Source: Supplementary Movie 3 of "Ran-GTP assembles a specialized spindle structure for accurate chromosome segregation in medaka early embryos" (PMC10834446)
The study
The authors film chromosomes and microtubules in living, early dividing embryos of the medaka fish (Oryzias latipes), and test what builds the mitotic spindle in these very large cells, which contain centrosomes.

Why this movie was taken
It is a microtubule regrowth assay. An embryo that had just entered mitosis was kept in ice-cold salt solution for 20-30 min to take apart its microtubules, then moved to a pre-chilled dish and filmed at room temperature as it warmed. No drug or knockdown is described for this movie. Left panel: merge of RCC1-mCherry (magenta, a chromatin-binding protein marking chromosomes) and EGFP-α-tubulin (green, microtubules). Right panel: greyscale, unlabelled, apparently the tubulin channel alone. Each frame is a maximum-intensity projection of 5-7 planes 5 µm apart, about 15 s between frames, for about 19 min; the clock reads h:mm:ss. Scale bar 10 µm. The exact embryo stage is not stated.

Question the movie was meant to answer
After warming, where and when does tubulin signal reappear relative to the chromosomes, and how does its arrangement change over time?

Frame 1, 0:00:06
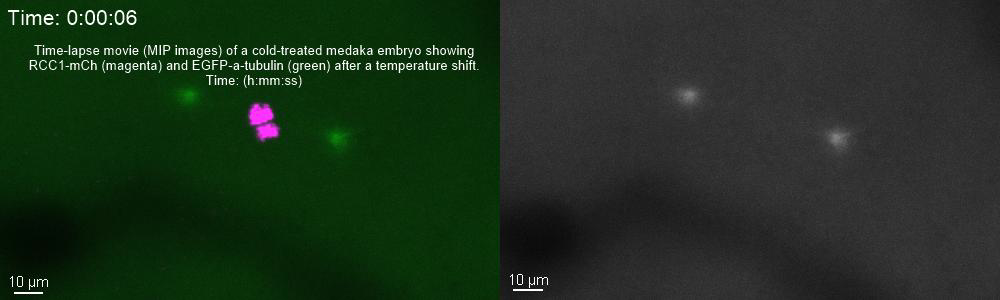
This is a mitotic medaka blastomere, a very large cell that must build a bipolar spindle around a tiny set of chromosomes. Its two centrosomes hold γ-tubulin-rich material that nucleates microtubules. In other systems chromatin also promotes microtubule assembly, partly through RCC1, which loads Ran with GTP there and so releases spindle assembly factors locally. In a large cell the centrosomes can lie far from the chromosomes, so which source builds the spindle is an open question. Cold shifts tubulin from polymer to free dimer; rewarming lets polymer regrow, and the sites where it reappears first reveal the active nucleators.

The spindle is essentially dismantled now. EGFP-α-tubulin is mostly diffuse in the cytoplasm, with only two small, fuzzy foci, almost certainly the centrosomes, about 50 µm apart. These may be short cold-resistant microtubules, tubulin held in pericentriolar material, or regrowth begun during transfer; the frame cannot separate these. The chromosomes, marked by RCC1-mCherry, are condensed into two adjoining clumps roughly midway between the foci, so the bipolar layout has survived the loss of most microtubules. No tubulin enrichment is detectable on or around the chromosomes, and no fibres link them to either pole, which gives a clean baseline for chromatin-associated regrowth.

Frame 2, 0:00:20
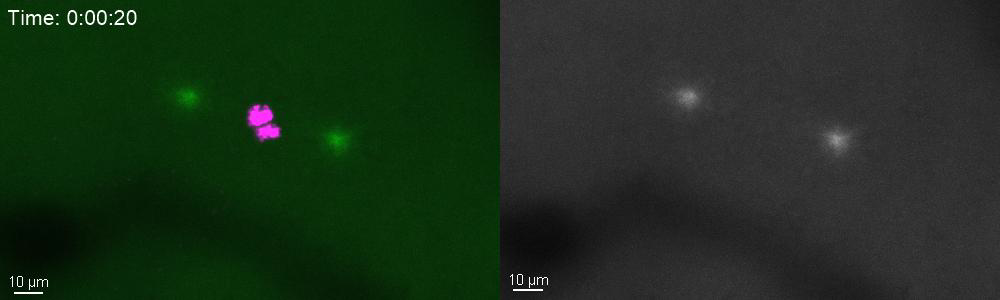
The centrosomes appear to be starting to regrow microtubules. In 14 s the tubulin focus at each pole has become slightly brighter, with a broader hazy halo. This is what short astral microtubules would look like if they were extending from γ-tubulin in the pericentriolar material as warming favours polymer, although single fibres are not resolved. Because both foci gain signal together, renewed growth is more likely than a static pool of trapped tubulin, but the step is small and a slight focus change could contribute. Cold-resistant stubs may still be acting as seeds.

The chromosomes show no matching response. The two RCC1-marked clumps keep their shape and position, and tubulin around them stays at the cytoplasmic level. Each halo still ends well short of the chromosomes, some 25 µm from either pole, so there is no sign yet of microtubules reaching or pulling on them. Chromatin-driven assembly may simply need longer, or more warmth, to become detectable.

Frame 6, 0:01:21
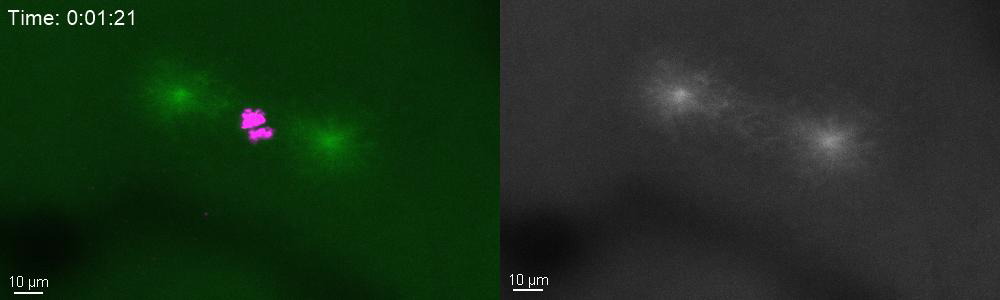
The centrosomes are now clearly nucleating microtubules. Each focus has opened into a radial aster, its visible reach growing from roughly 6 to about 14 µm in a minute, which confirms real regrowth rather than trapped tubulin. The two asters expand together while the centrosomes stay about 52-53 µm apart, so the asters are not yet visibly changing pole spacing; poles and chromosomes only drift together.

Growth is also becoming uneven. From about 0:00:50 one aster shows wispy tubulin on its chromosome-facing side, and by 0:01:21 a faint, fibrous haze spans the gap between the poles and passes over the chromosomes, some 26 µm from either pole. On their outer sides the asters do not yet reach that far, so equal outgrowth in all directions does not explain the haze. Astral microtubules may be favoured there by a Ran-GTP gradient around chromatin, or new microtubules may be forming near the chromosomes or branching from existing ones; this projection cannot tell these apart. Centrosomal regrowth clearly came first. The chromatin clumps shift only slightly in outline, with no sign of directed pulling.

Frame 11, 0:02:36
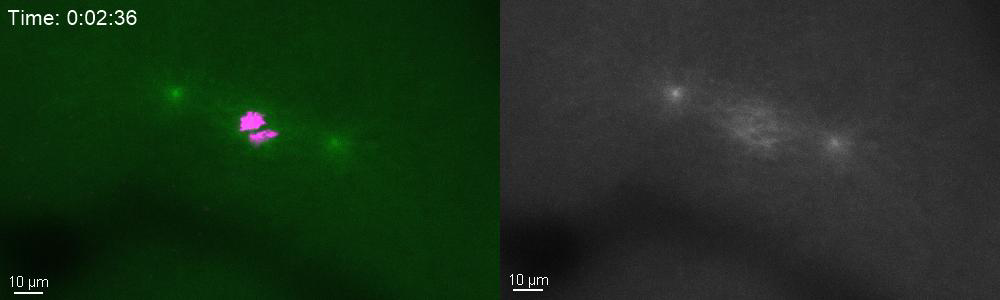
The main site of microtubule assembly is shifting from the centrosomes to the chromosomes. Each aster empties outward: its centre dims first, while a faint ring of tubulin travels away from the pole at roughly 20 µm/min, passing 30 µm by 0:02:36, and leaves behind a compact focus with only a faint halo. Microtubules that simply shrank back to the centrosome would be lost from the outer edge first. A synchronised burst of microtubules has therefore probably grown out and detached, or lost its inner ends, without being fully replaced at the pole. The speed is close to aster growth in frog egg extract, about 20 µm/min (PMC5207775).

Meanwhile the thin haze between the poles condenses around the chromatin, becoming by 0:02:20 a fibrous mass about 20 µm across that then brightens. The dim zones separating it from both poles favour local assembly or stabilisation near chromatin over simple arrival of aster fibres. Ran-GTP-released assembly factors and branching nucleation probably contribute, but microtubules from the asters sweep this region at the same time and could have seeded it; tubulin or assembly factors may also be shifting from poles to chromatin. Defocus or bleaching would not explain a travelling ring while the foci stay sharp.

The poles move apart to about 56-57 µm. The chromosomes stay in two clumps, the smaller one somewhat stretched, with no clear alignment yet.

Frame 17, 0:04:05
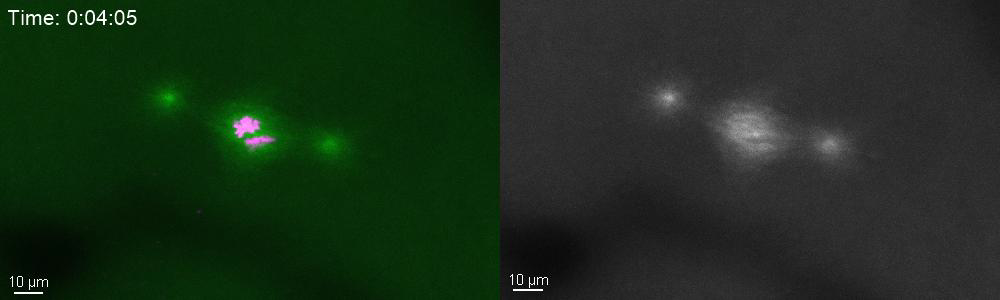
The microtubules around the chromosomes are organising into a spindle-like array. The tubulin mass brightens steadily and, from about 0:03:35, its loose meshwork becomes roughly parallel bundles along the pole-to-pole axis, with the end facing one centrosome beginning to taper. In other systems kinesin-5 and other crosslinkers, together with dynein, sort chromatin-associated microtubules this way; the brightest strands could be early kinetochore fibres, but attachments are not resolved.

Both centrosomes also gain signal, yet their halos stay compact and much dimmer zones still separate them from the central array. This supports continued local nucleation or branching near chromatin, although sparse pole-derived fibres could be contributing. With poles and centre brightening together, simple loss of tubulin from asters to the chromatin no longer explains the pattern well.

The poles remain about 57 µm apart. The larger chromatin clump becomes more lobed and the smaller one thinner along the spindle axis, perhaps because microtubules are now pushing or pulling on them, but no metaphase plate has formed.

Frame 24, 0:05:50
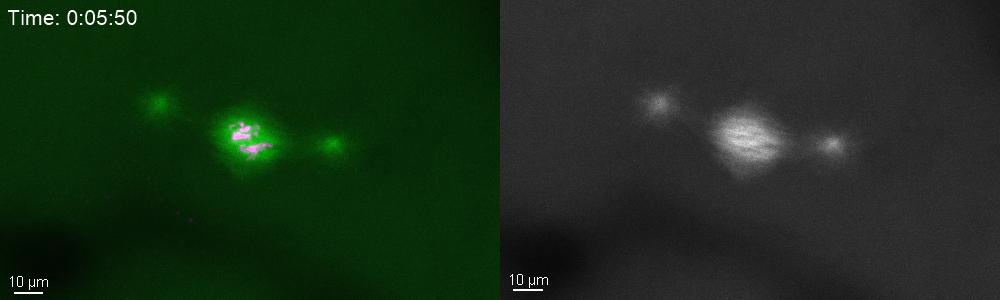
The chromosomes are now embedded in a denser, better ordered microtubule array, whose growth is outpacing that of the centrosomes. Tubulin signal there rises steadily and the loose strands resolve into parallel bundles along the pole-to-pole axis, while the array stays about 28-29 µm long, faint ends included. Polymer is therefore being added mainly within the existing array, probably by chromatin-stimulated and branching nucleation, with crosslinkers and motors bundling it. Fainter tubulin bulging from one flank suggests that some microtubules are not yet aligned.

The centrosomes remain outside this array. One dims while the other sharpens, which may partly reflect focus, and only faint strands bridge the gaps. The poles separate slightly, to about 60 µm, without the array lengthening, so mechanical coupling looks weak.

From about 0:04:50 the larger chromatin clump loosens into irregular pieces within the bundles, and the smaller one becomes lumpier. Microtubule forces on individual chromosomes are a likely cause, but no metaphase plate has formed.

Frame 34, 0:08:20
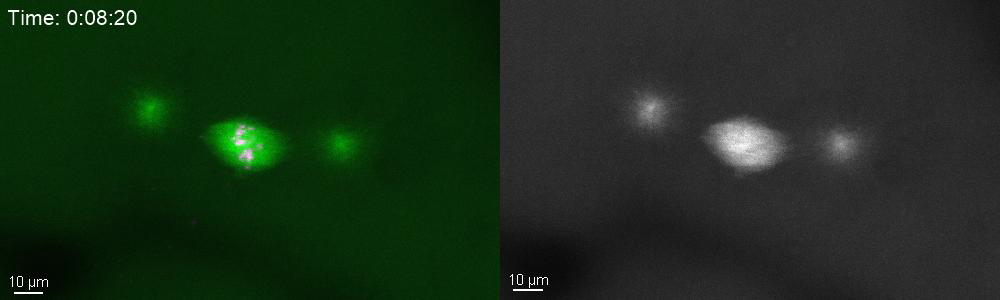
The microtubule array around the chromosomes is becoming a compact bipolar spindle that forms apart from the centrosomes. It narrows from about 24 to 19 µm while its length stays near 28-29 µm. The bulge on its flank shrinks to a remnant and the outline becomes a smooth barrel with partly tapered ends, so stray microtubules are probably being drawn into line or lost. In other spindles, dynein-NuMA and kinesin-14 focus minus ends while kinesin-5 slides antiparallel microtubules apart; similar sorting is likely here. Tubulin in the array rises until about 0:07:05 and then levels off, so net assembly inside it is ending.

The centrosomes move apart to about 66 µm, and their asters broaden and gain tubulin. The gaps to the spindle ends persist, at some 20 µm, so the centrosomes do not sit at those ends, although sparse linking fibres could still transmit force.

From about 0:06:20 the RCC1-marked chromosomes gather from an oblique spread into an irregular column across the spindle's middle. This looks like congression, probably driven by kinetochore motors and polar ejection forces, but the plate is still ragged. RCC1-mCherry on them also becomes fainter; bleaching, overlap in the edge-on column or loss of RCC1 from chromatin could each contribute.

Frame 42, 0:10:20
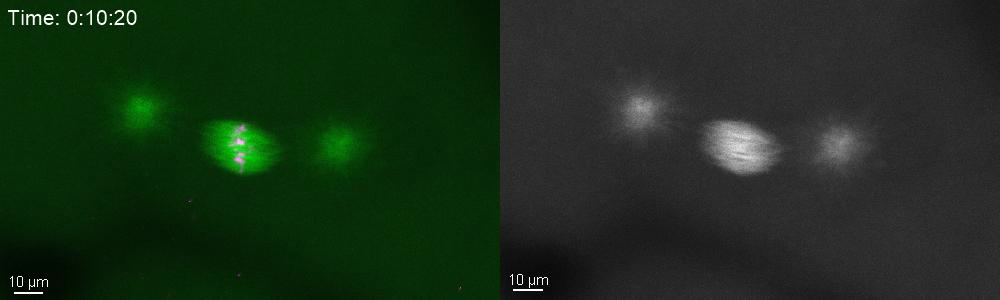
The chromosomes are completing congression inside a spindle that has reached a nearly steady size. Over two minutes, the ragged RCC1-marked column tightens into a narrow plate across the spindle's middle. A faint outlier on one side draws closer and dims until, by 0:10:20, it is barely distinct from the plate's edge. Balanced kinetochore pulling and polar ejection forces probably hold the plate there, although attachments are not resolved.

The spindle stays about 28 µm long and 18-19 µm wide, while its microtubules resolve into sharper parallel bundles, probably including kinetochore fibres, and the last flank remnant disappears. Its tubulin signal falls by about a tenth while the cytoplasm keeps its level, so net growth has given way to slight loss of polymer, or to some defocus, rather than bleaching. Its ends stay fairly broad, so they are not tightly focused.

The centrosomal asters gain tubulin and broaden, with radial fibres more visible, so polymer may be shifting from spindle to asters. The centrosomes separate to about 69 µm without the spindle lengthening. Cytoplasmic or cortical dynein could be pulling on the asters. A faint strand toward one centrosome around 0:09:06 shows that occasional links remain possible.

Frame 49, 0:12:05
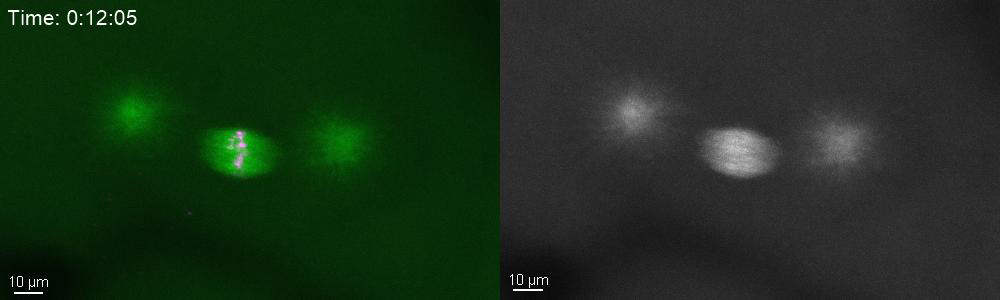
The spindle is holding at metaphase while the centrosomal asters keep growing. The chromosomes remain in a narrow plate across the spindle's middle. By 0:12:05 a few RCC1-marked pieces sit slightly to one side, but no two sets are separating, so this may be chromosome oscillation or rotation rather than anaphase. The spindle stays about 27 µm long and narrows only slightly, to about 18 µm, with less distinct bundles. Its tubulin signal falls by a further sixth or so. The surrounding cytoplasm does not dim, so bleaching is unlikely; net loss of spindle polymer fits better, though defocus could add to it.

Both asters gain signal over the same interval and spread into wider, more diffuse halos with finer radial fibres, so the balance of polymer is moving from spindle to asters. In other early embryos asters enlarge as Cdk1 activity falls, so this could foreshadow mitotic exit, but continued recovery from cold fits too.

The centrosomes drift to about 72 µm apart, while the spindle turns slightly and shifts farther off the line joining them, now by about 8 µm. That independent movement supports weak mechanical coupling.

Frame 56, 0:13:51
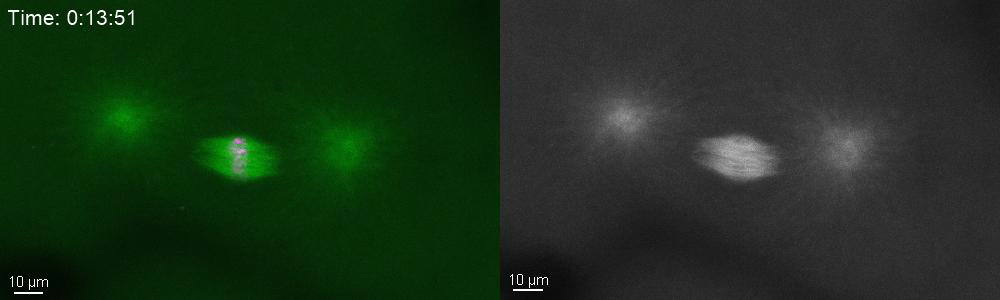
The spindle is probably entering anaphase. The chromosome pieces beside the plate at 0:12:05 largely rejoin it by 0:12:35, and small ones reappear from 0:13:06, which supports oscillation around metaphase. Between 0:13:36 and 0:13:51 the whole RCC1-marked plate abruptly becomes wider and fainter, as expected if APC/C-activated separase has just cleaved cohesin and sister chromatids are starting to part. Two sets are not yet resolved, so plate rotation or defocus remains possible.

The spindle slims from about 18 to 15-16 µm and lengthens slightly, to about 29 µm. Its bundles look sharper and the end facing one centrosome more pointed, perhaps through antiparallel sliding or loss of outer microtubules.

The asters spread farther, with fine fibres reaching out around the spindle, which fits falling Cdk1 activity better than at 0:12:05. The centrosomes separate to about 77 µm, widening the gaps to the spindle tips to over 20 µm, so they are probably pulled outward by their own asters rather than pushed by the spindle.

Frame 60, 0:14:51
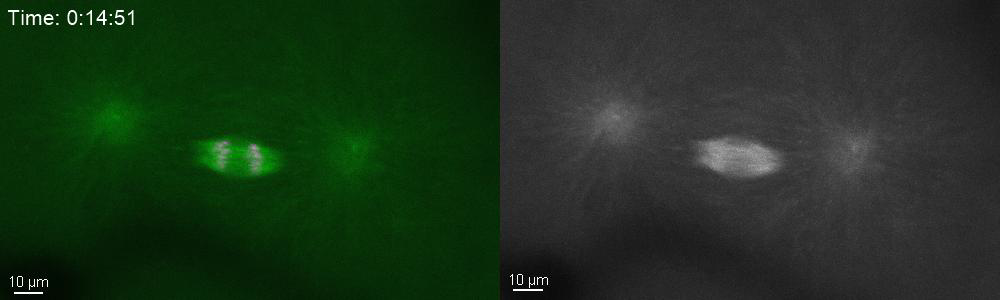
The spindle is in anaphase, which confirms that the wider, fainter plate at 0:13:51 was sister chromatids beginning to part. Two RCC1-marked sets are resolved by 0:14:05, about 4 µm apart, and separate steadily to about 11 µm by 0:14:51, roughly 4-5 µm/min per set. The spindle lengthens only from about 29 to 31 µm over this minute while each set nears its own spindle end, so this is mainly anaphase A, probably through kinetochore-fibre depolymerisation or poleward flux, with a smaller contribution from spindle elongation (anaphase B) already present. The chromosomes are therefore segregating on a spindle whose ends still lie far from the centrosomes.

The spindle slims to about 14 µm and tubulin thins slightly between the chromatid sets, perhaps as non-kinetochore microtubules are lost or slide apart.

The asters lose brightness at their centres but send longer fibres past the spindle's flanks, as expected when Cdk1 activity falls. The centrosomes separate faster, to about 82 µm, several micrometres more than the spindle gains, which further supports outward pulling on the asters and weak coupling to the spindle.

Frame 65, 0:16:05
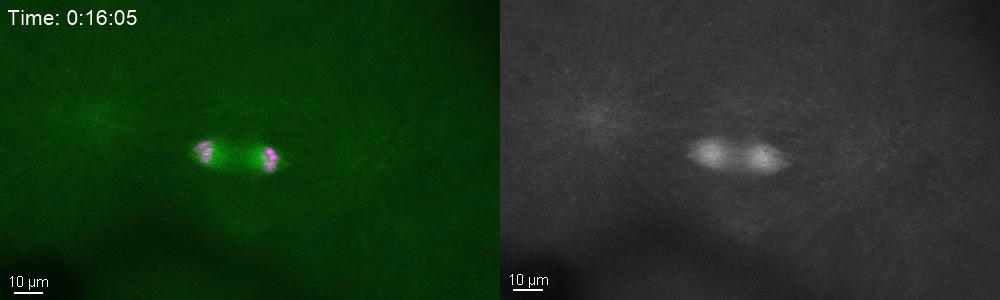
The spindle is finishing anaphase A while it continues to elongate. The RCC1-marked chromatid sets part steadily from about 11 to 22 µm, at about 4.5 µm/min per set, and now sit almost at the spindle ends. The spindle lengthens from about 31 to 34 µm, so anaphase B, perhaps through antiparallel sliding, adds to poleward movement but accounts for only about a quarter of the separation.

Its microtubules are splitting into two masses. From about 0:15:20 the middle dims, and by 0:16:05 tubulin peaks just inside each chromatid set, joined by a few faint parallel bundles. Midzone polymer is probably sliding apart or depolymerising, while chromatin may still support microtubules locally.

RCC1-mCherry on the chromatids brightens, which bleaching cannot explain. The sets may be compacting or binding more RCC1, or coming into better focus. In worm oocytes the Ran activator also returns to chromatin in anaphase (PMC11222656).

The aster centres fade while fine fibres persist widely around the spindle, fitting further aster expansion at mitotic exit. One centrosome moves about 6 µm farther out; the other becomes too diffuse to track reliably, possibly partly through defocus.

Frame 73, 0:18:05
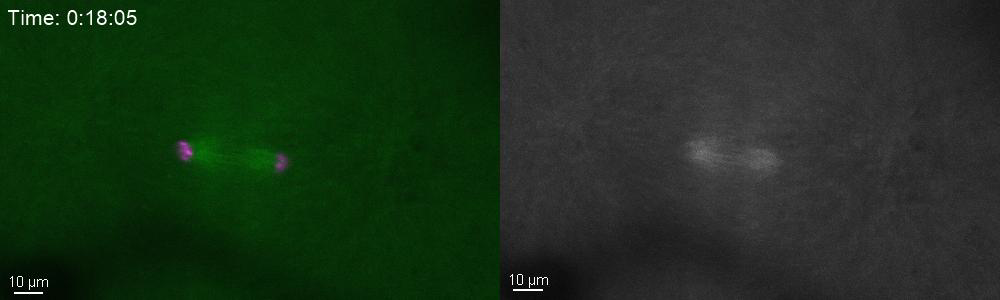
The blastomere is in late anaphase, with its chromatid sets still parting while the spindle that carried them comes apart. The RCC1-marked sets move from about 22 to 33 µm apart, slowing from near 4 to about 2 µm/min per set, and they gather into more compact clumps, with no sign yet of swelling nuclei.

By 0:16:50 the tubulin tips beyond the chromatids are nearly gone. Afterwards each set moves off the outer edge of its tubulin mass, while the masses separate only slightly. Shortening fibres inside the original spindle cannot explain that late movement alone; the chromatids may be pushed by sliding midzone bundles or pulled outward by aster microtubules, possibly through dynein.

Between the sets, thin parallel bundles become distinct as surrounding polymer thins, consistent with a central spindle. Beyond its flanks, from about 0:17:20, the aster haze begins to part along a faint tubulin-poor seam in line with the midzone, so two arrays are probably meeting there. Spindle tubulin fades steadily, fitting disassembly, but RCC1 also dims after 0:17:20, so defocus probably contributes. The centrosome that was still visible fades out too; no furrow is visible.

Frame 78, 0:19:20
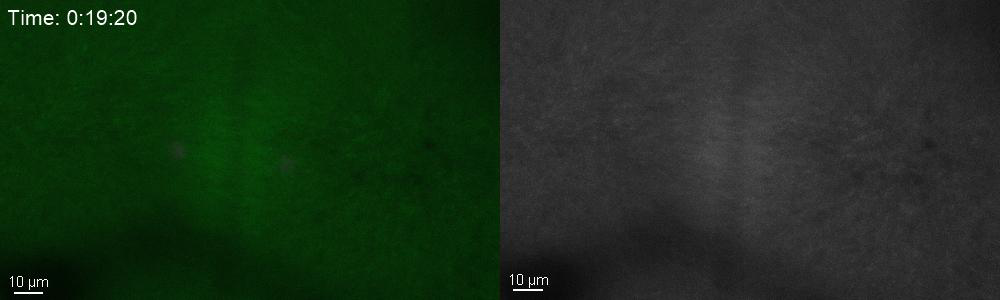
The blastomere is leaving mitosis, and its microtubules are changing from a compact spindle into two broad arrays that meet between the chromatid sets. The parallel central bundles blur by 0:18:35 and are no longer distinct by about 0:19:05. In their place a wide tubulin haze with fine fibres extends well beyond the old spindle's flanks. The tubulin-poor seam that was faint on the flanks deepens and, as the central bundles go, becomes continuous across the spindle axis, roughly midway between the chromatid sets and clearest at 0:19:20. In frog eggs, paired asters meet at the midplane in an antiparallel zone that recruits cytokinesis regulators, locally disassembles microtubules and so defines the cleavage plane (PMC7759381). That is probably what this is, although the centrosomes are not visible and no furrow appears.

The RCC1-marked sets separate from about 33 to 37 µm, at a steady rate just under 2 µm/min per set, so segregation continues without an obvious spindle between them. Both sets blur and fade, one ahead of the other; defocus probably explains much of this and exaggerates spindle loss, so decondensation cannot be judged.

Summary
This medaka blastomere rebuilt its spindle mainly around its chromosomes, while its centrosomes formed separate asters. At 0:00:06 tubulin was concentrated only at two centrosomal foci about 52 µm apart, with condensed chromosomes between them. Asters grew first, by 0:01:21. Their microtubules then dispersed outward as a fading ring, leaving compact foci, while a fibrous mass formed around chromatin by 0:02:36. That mass ordered into parallel bundles (0:04:05-0:05:50) and narrowed, at nearly constant length, into a spindle about 28 µm long with a narrow chromosome plate by 0:10:20. RanGTP-dependent and branching nucleation, then motor-driven sorting, probably did this, but no molecule was tested here. From about 0:07:05 spindle tubulin levelled off and then declined while the asters regrew. Chromatids were separating by 0:14:05, mainly by anaphase A, with modest spindle elongation from the start. Asters spread widely, as expected at mitotic exit. A tubulin-poor seam appeared beside the midzone from about 0:17:20; by 0:19:20 it crossed the whole axis, the compact spindle was no longer visible, and the chromatid sets were about 37 µm apart. No furrow appeared.

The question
The movie answers the question clearly for the order and broad location of regrowth, but only partly for the source. Centrosomal tubulin was present at the start and grew first (0:00:20-0:01:21). A faint haze crossed the chromosomes by 0:01:21, before the asters reached as far on their outer sides, and became a distinct chromatin-associated mass by 0:02:20-0:02:36. This mass, rather than the asters, became the bipolar spindle (0:04:05-0:10:20), with dim gaps separating it from both centrosomes. That favours assembly near chromatin. However, projections about 15 s apart cannot exclude aster-derived microtubules as seeds, and depolymerisation was incomplete or regrowth had already begun by the first frame. One embryo without perturbation cannot show that chromatin is required.

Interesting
First, the centrosomes moved from about 52 to 82 µm apart by 0:14:51, while the spindle stayed near 27-29 µm until anaphase. Asters may be pulled outward by dynein, with weak spindle attachment. In the study's untreated embryos (Supplementary Movie 1, lower magnification, 3 min frames) centrosomes also move apart around metaphase, but much stronger tubulin signal joins them to the spindle. The nearly empty gaps here may therefore partly result from the cold. I am confident of the separation, less so of the cause. Laser-cutting astral fibres, or inhibiting dynein, would test it.

Second, between about 0:01:21 and 0:02:36 each aster emptied from the centre outward, as a ring moving at roughly 20 µm/min. A synchronised burst of growth followed by detachment from the centrosome fits better than shrinkage back to it. Competition with chromatin for assembly factors could explain why the poles did not refill at once. Confidence is high for the ring and low for the cause; EB1 tracking together with a minus-end marker, with and without RanT24N, would help.

Third, chromatids kept separating after 0:16:50, moving off the outer edges of their tubulin masses. Asters may pull them, or midzone sliding may push them. Confidence is moderate because defocus grew. Deeper stacks with midzone ablation, kinesin-5 inhibition or dynein inhibition could distinguish these.

